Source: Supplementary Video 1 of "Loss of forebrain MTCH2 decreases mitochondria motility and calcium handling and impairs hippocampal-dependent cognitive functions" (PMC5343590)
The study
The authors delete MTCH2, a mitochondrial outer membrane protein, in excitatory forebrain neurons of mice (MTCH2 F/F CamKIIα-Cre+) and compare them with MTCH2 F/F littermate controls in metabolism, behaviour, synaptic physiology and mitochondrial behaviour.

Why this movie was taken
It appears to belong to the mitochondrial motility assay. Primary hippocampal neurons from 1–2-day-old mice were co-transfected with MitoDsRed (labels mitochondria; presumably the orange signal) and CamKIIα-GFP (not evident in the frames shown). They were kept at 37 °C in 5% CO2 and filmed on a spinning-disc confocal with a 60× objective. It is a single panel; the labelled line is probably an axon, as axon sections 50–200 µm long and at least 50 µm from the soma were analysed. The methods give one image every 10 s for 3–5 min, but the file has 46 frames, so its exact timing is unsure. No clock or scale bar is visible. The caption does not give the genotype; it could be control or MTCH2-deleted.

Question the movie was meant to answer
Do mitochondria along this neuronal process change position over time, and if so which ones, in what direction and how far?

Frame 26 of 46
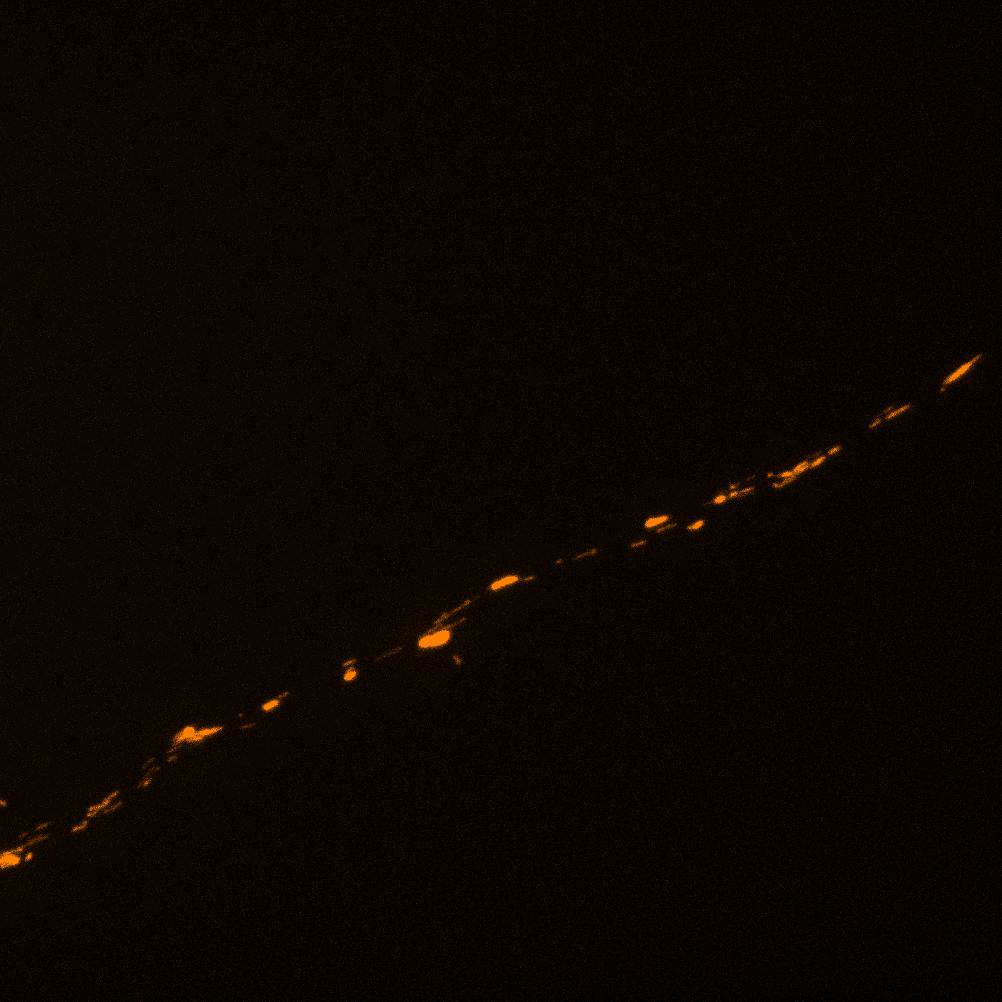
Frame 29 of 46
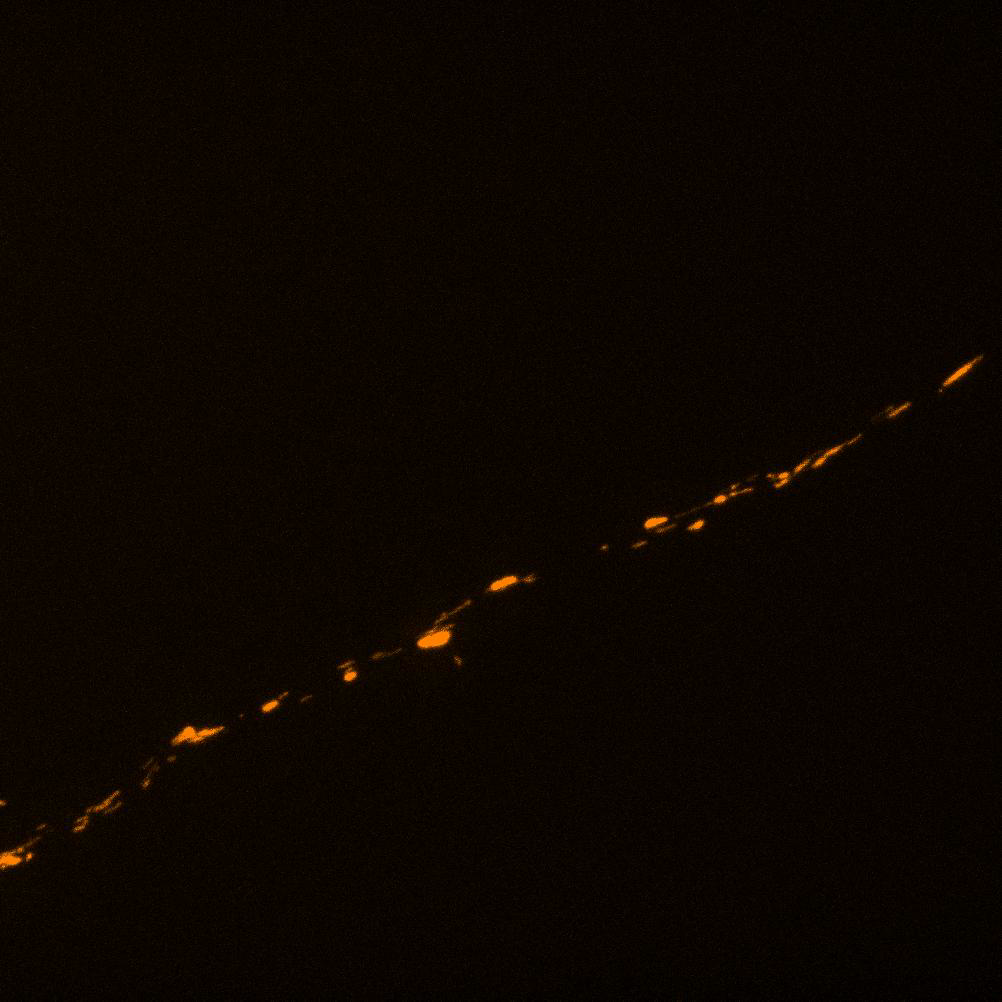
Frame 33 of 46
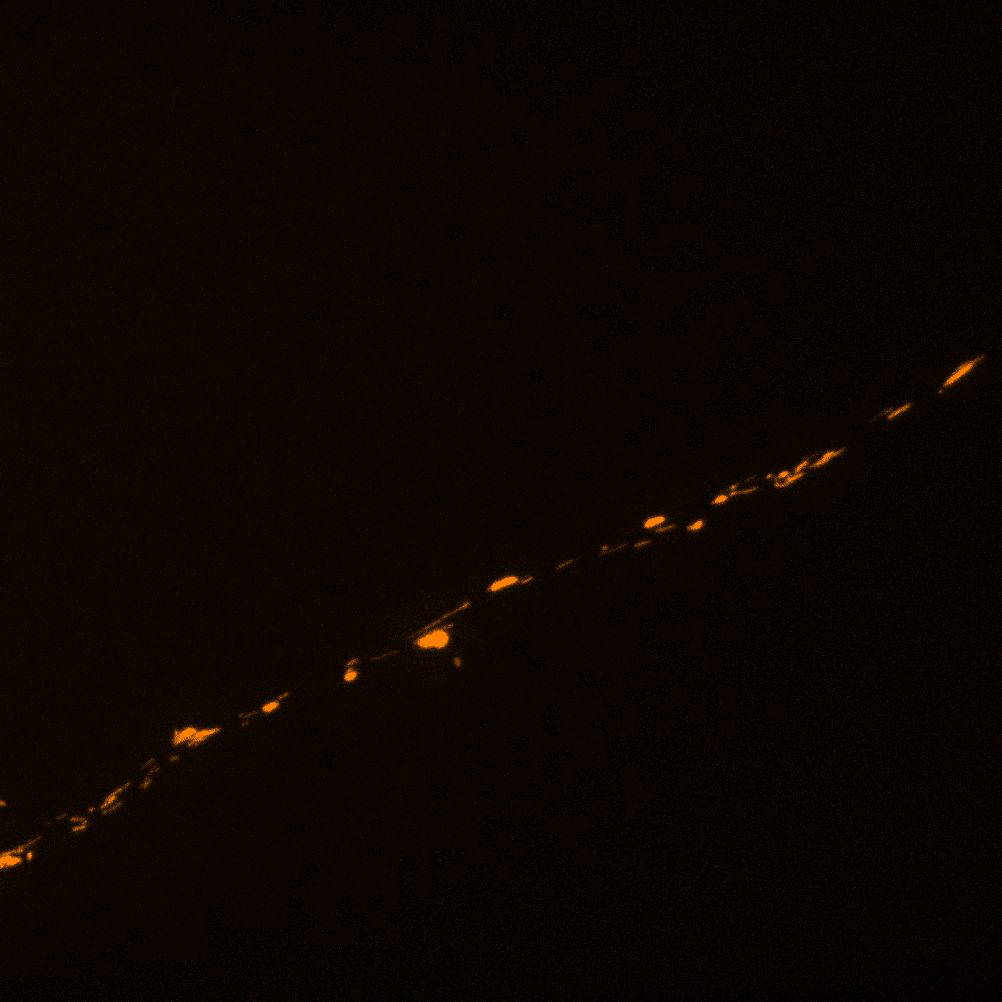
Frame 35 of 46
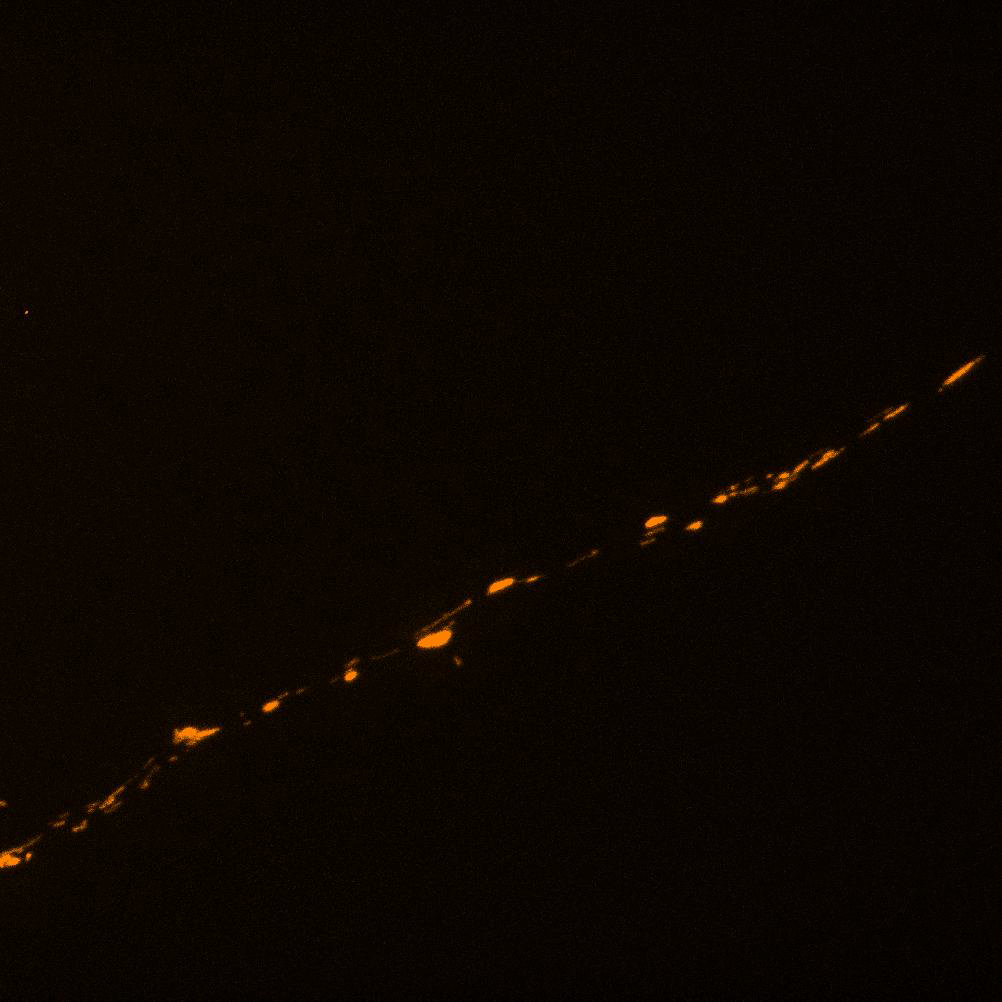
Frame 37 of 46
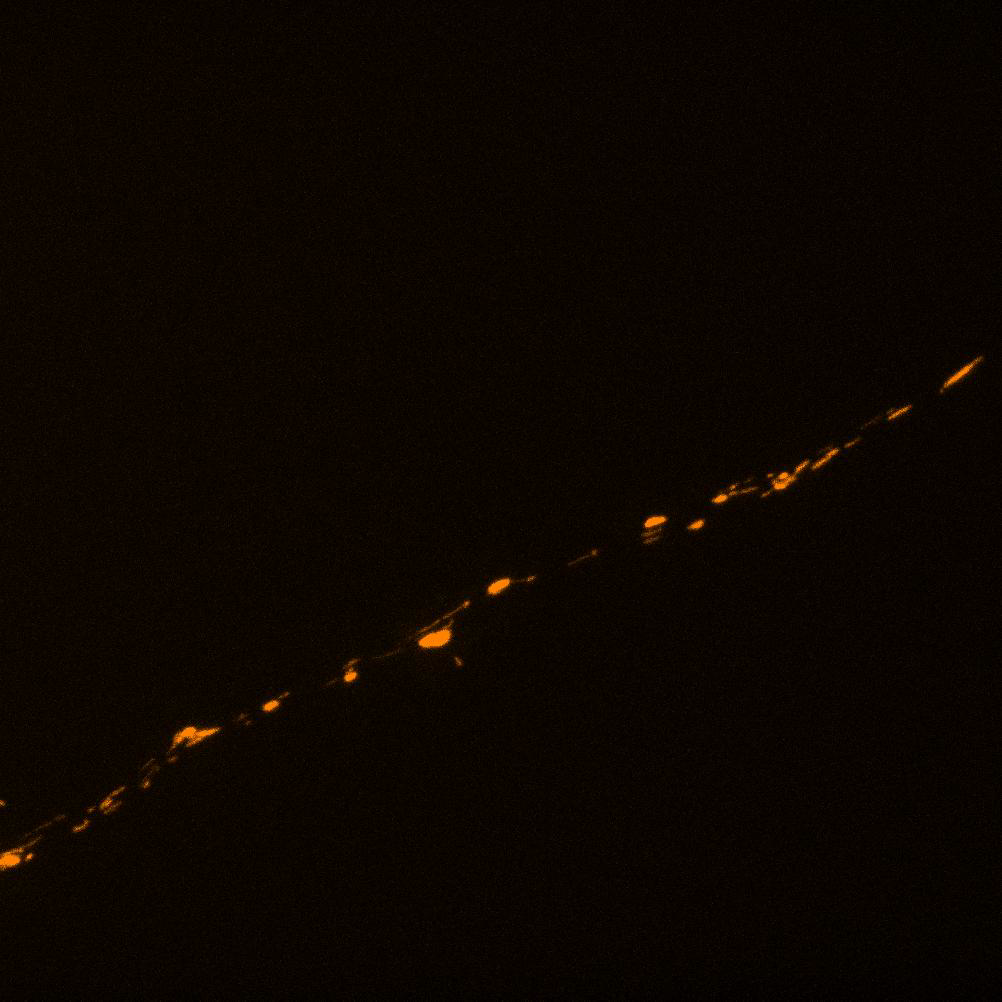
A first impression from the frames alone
A parked mitochondrion switches between two resting positions, as if held by an elastic or two-site anchor. Seen: the small mitochondrion holds one place through frame 26. By frame 28 it sits about its own diameter nearer the far cluster and stays there through frame 34. It steps back at frame 35, and makes a one-frame excursion the same way around frame 43. Neighbouring large bodies do not make these steps. The first step coincides with a traveller reversing beside it, and the return with a rod lining up against it. The fast bright runner passed it at frames 7-8 with no lasting displacement. Established: syntaphilin and actin-based anchors can hold axonal mitochondria. Inference: long dwells at two places with quick steps between them suggest two neighbouring docking positions, or a tether that slow partners can pull and fast ones do not engage. The anchored state would then be load-sensitive rather than simply on or off.

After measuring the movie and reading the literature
A parked nerve-cell mitochondrion hops and returns
One small, apparently parked mitochondrion, out of twelve followed in a mouse nerve fibre, jumped about two of its own widths along the fibre, stayed there for seven frames, then jumped back almost to where it began; a single round trip cannot show whether an anchor, a passing neighbour or the ordinary transport motors did it.

The movie follows mitochondria along a neuronal process, by the supplement's order in a control (MTCH2 F/F) cell. In the sparse middle stretch sits one small round mitochondrion that looks parked. The first reader said it switches between two resting places, as if on an elastic or two-site anchor.

The tests that could show an anchor, which are faster imaging, anchor labels and repeated hops, cannot be run on this file. The one available test, whether hops go with contact, did not support contact as the trigger.

The switching is real, in 1 of 12 parked mitochondria followed here. The dot rests near 0 px for frames 1-27, near +12.7 px for frames 28-34, and near +1 px from frame 35, with one visit to +8 px at frame 43. Each move takes at most one frame interval and covers about two dot widths. None of 11 brighter neighbours made a lasting step over 5 px. One of them did move 4.5-5 px at the return, when a passer seemed to overlap it, and a nearby dim rod drifted. Image blocks around the dot refresh in every frame, so compression did not create the jump. The vacated place is empty, so two dots do not alternate, although the signal is 19% higher at the second place and a swap between frames is not fully excluded.

The cause is untested. Thin rods touch the dot at both main steps, and all 4 large steps fall in intervals with contact. But 25 of 45 intervals have contact (p=0.12; p=0.18 by circular shift), and up to the return only 2 of 14 contact intervals contain a large step. At frame 43 the dot moved while the rod beside it stayed, and it stopped between the two sites. It also crept within the first site. In Video 2 one traveller passed several parked mitochondria without displacing them, and 0 of 14 hopped, though those were brighter bodies in the other genotype.

A simpler account is one short motor run each way by a loosely held mitochondrion. If the pixel is about 0.13 µm, an inference I cannot check, the hop is about 1.5-1.7 µm. Single fast runs in zebrafish axons average 1.5 to 2.1 µm, and stationary mitochondria are known to wiggle (PMC6579510). The near-exact return still hints at a preferred place, but one round trip cannot separate preference from chance.

The paper does not mention the event (Figure 4; Figure S3). What is left as new is a single example of a parked mitochondrion resting at a second place and returning. Fast imaging of many small parked mitochondria would settle it.

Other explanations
1. Moved by touching mitochondria (pull, push or transient join). For: a thin rod touches the dot in frame 28; another reaches it in frame 34, and at 35 the rod's near end moves 4 px the same way as the dot. All 4 of 4 big steps fall in intervals with contact. Against: 25 of 45 intervals have contact (Fisher p=0.12; circular shift p=0.18). Up to the return, only 2 of 14 contact intervals had a big step, against 0 of 20 without; only 1 of 5 contact onsets had one. At frame 43 the dot leaves and the rod stays. Video 2's traveller displaces nothing. Not excluded. 22%.

2. Two docking sites or an elastic/two-site tether (the first reader's reading). For: two narrow rest positions, return near the origin. Against: one round trip, 1 of 12 mitochondria, intermediate stop, creep at site one; an elastic tether should recoil rather than rest seven frames extended unless something holds it. Load and anchor unmeasured. The claim that fast runners do not engage it rests on 1 bright passage (frame 7). 16%.

3. Movement of the fibre or a parallel neurite carrying the dot. Against: neighbours do not share lasting steps. For: the nearby dim rod drifts over frames 30-38. 6%.

4. Different mitochondria at the two places. For: 19% signal change, frame interval long enough for a swap. Against: one dot at all times, similar size. 6%.

Compression, drift or spliced frames: excluded as cause of 7-12 px steps.

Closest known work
Nearest: PMC6579510 (opened), orbital tracking of mitochondria in zebrafish axons. Same: runs averaging 1.5-2.1 µm alternating with pauses, more pausing near stationary mitochondria, and 'wiggling' versus fully immobile stationary mitochondria read as different extents of anchorage. Differs: it tracks translocating mitochondria. Left as new: one parked mitochondrion resting at a second place about two widths away and returning.
PMC4705540 (opened): stationary fly axonal mitochondria fuse and divide with passing ones; no such displacement in the passages read.
PMC4930613 (opened): syntaphilin/DISC1 anchoring; motile means at least 2 µm in 2 min, so this hop would probably score as stationary.
PMC13131547 (opened): model of steric collisions between axonal mitochondria; a theoretical basis for rival 1.
PMC6823667 (search result only, not opened): crowding and local cargo movement.

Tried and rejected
Drift or local stretch: rejected as the main cause, no lasting shared step in 11 neighbours. Frozen blocks or repeated frames: rejected. Two dots alternating: vacated site at background. The dot as swollen end of the thin rod: rejected, they separate in frames 34 and 43. Contact as trigger: tested two ways, not significant. Other hops in the same movie: 0 of 11. Repeat in Video 2: 0 of 14. Nine literature searches returned no title or opening describing this; titles and abstracts only.

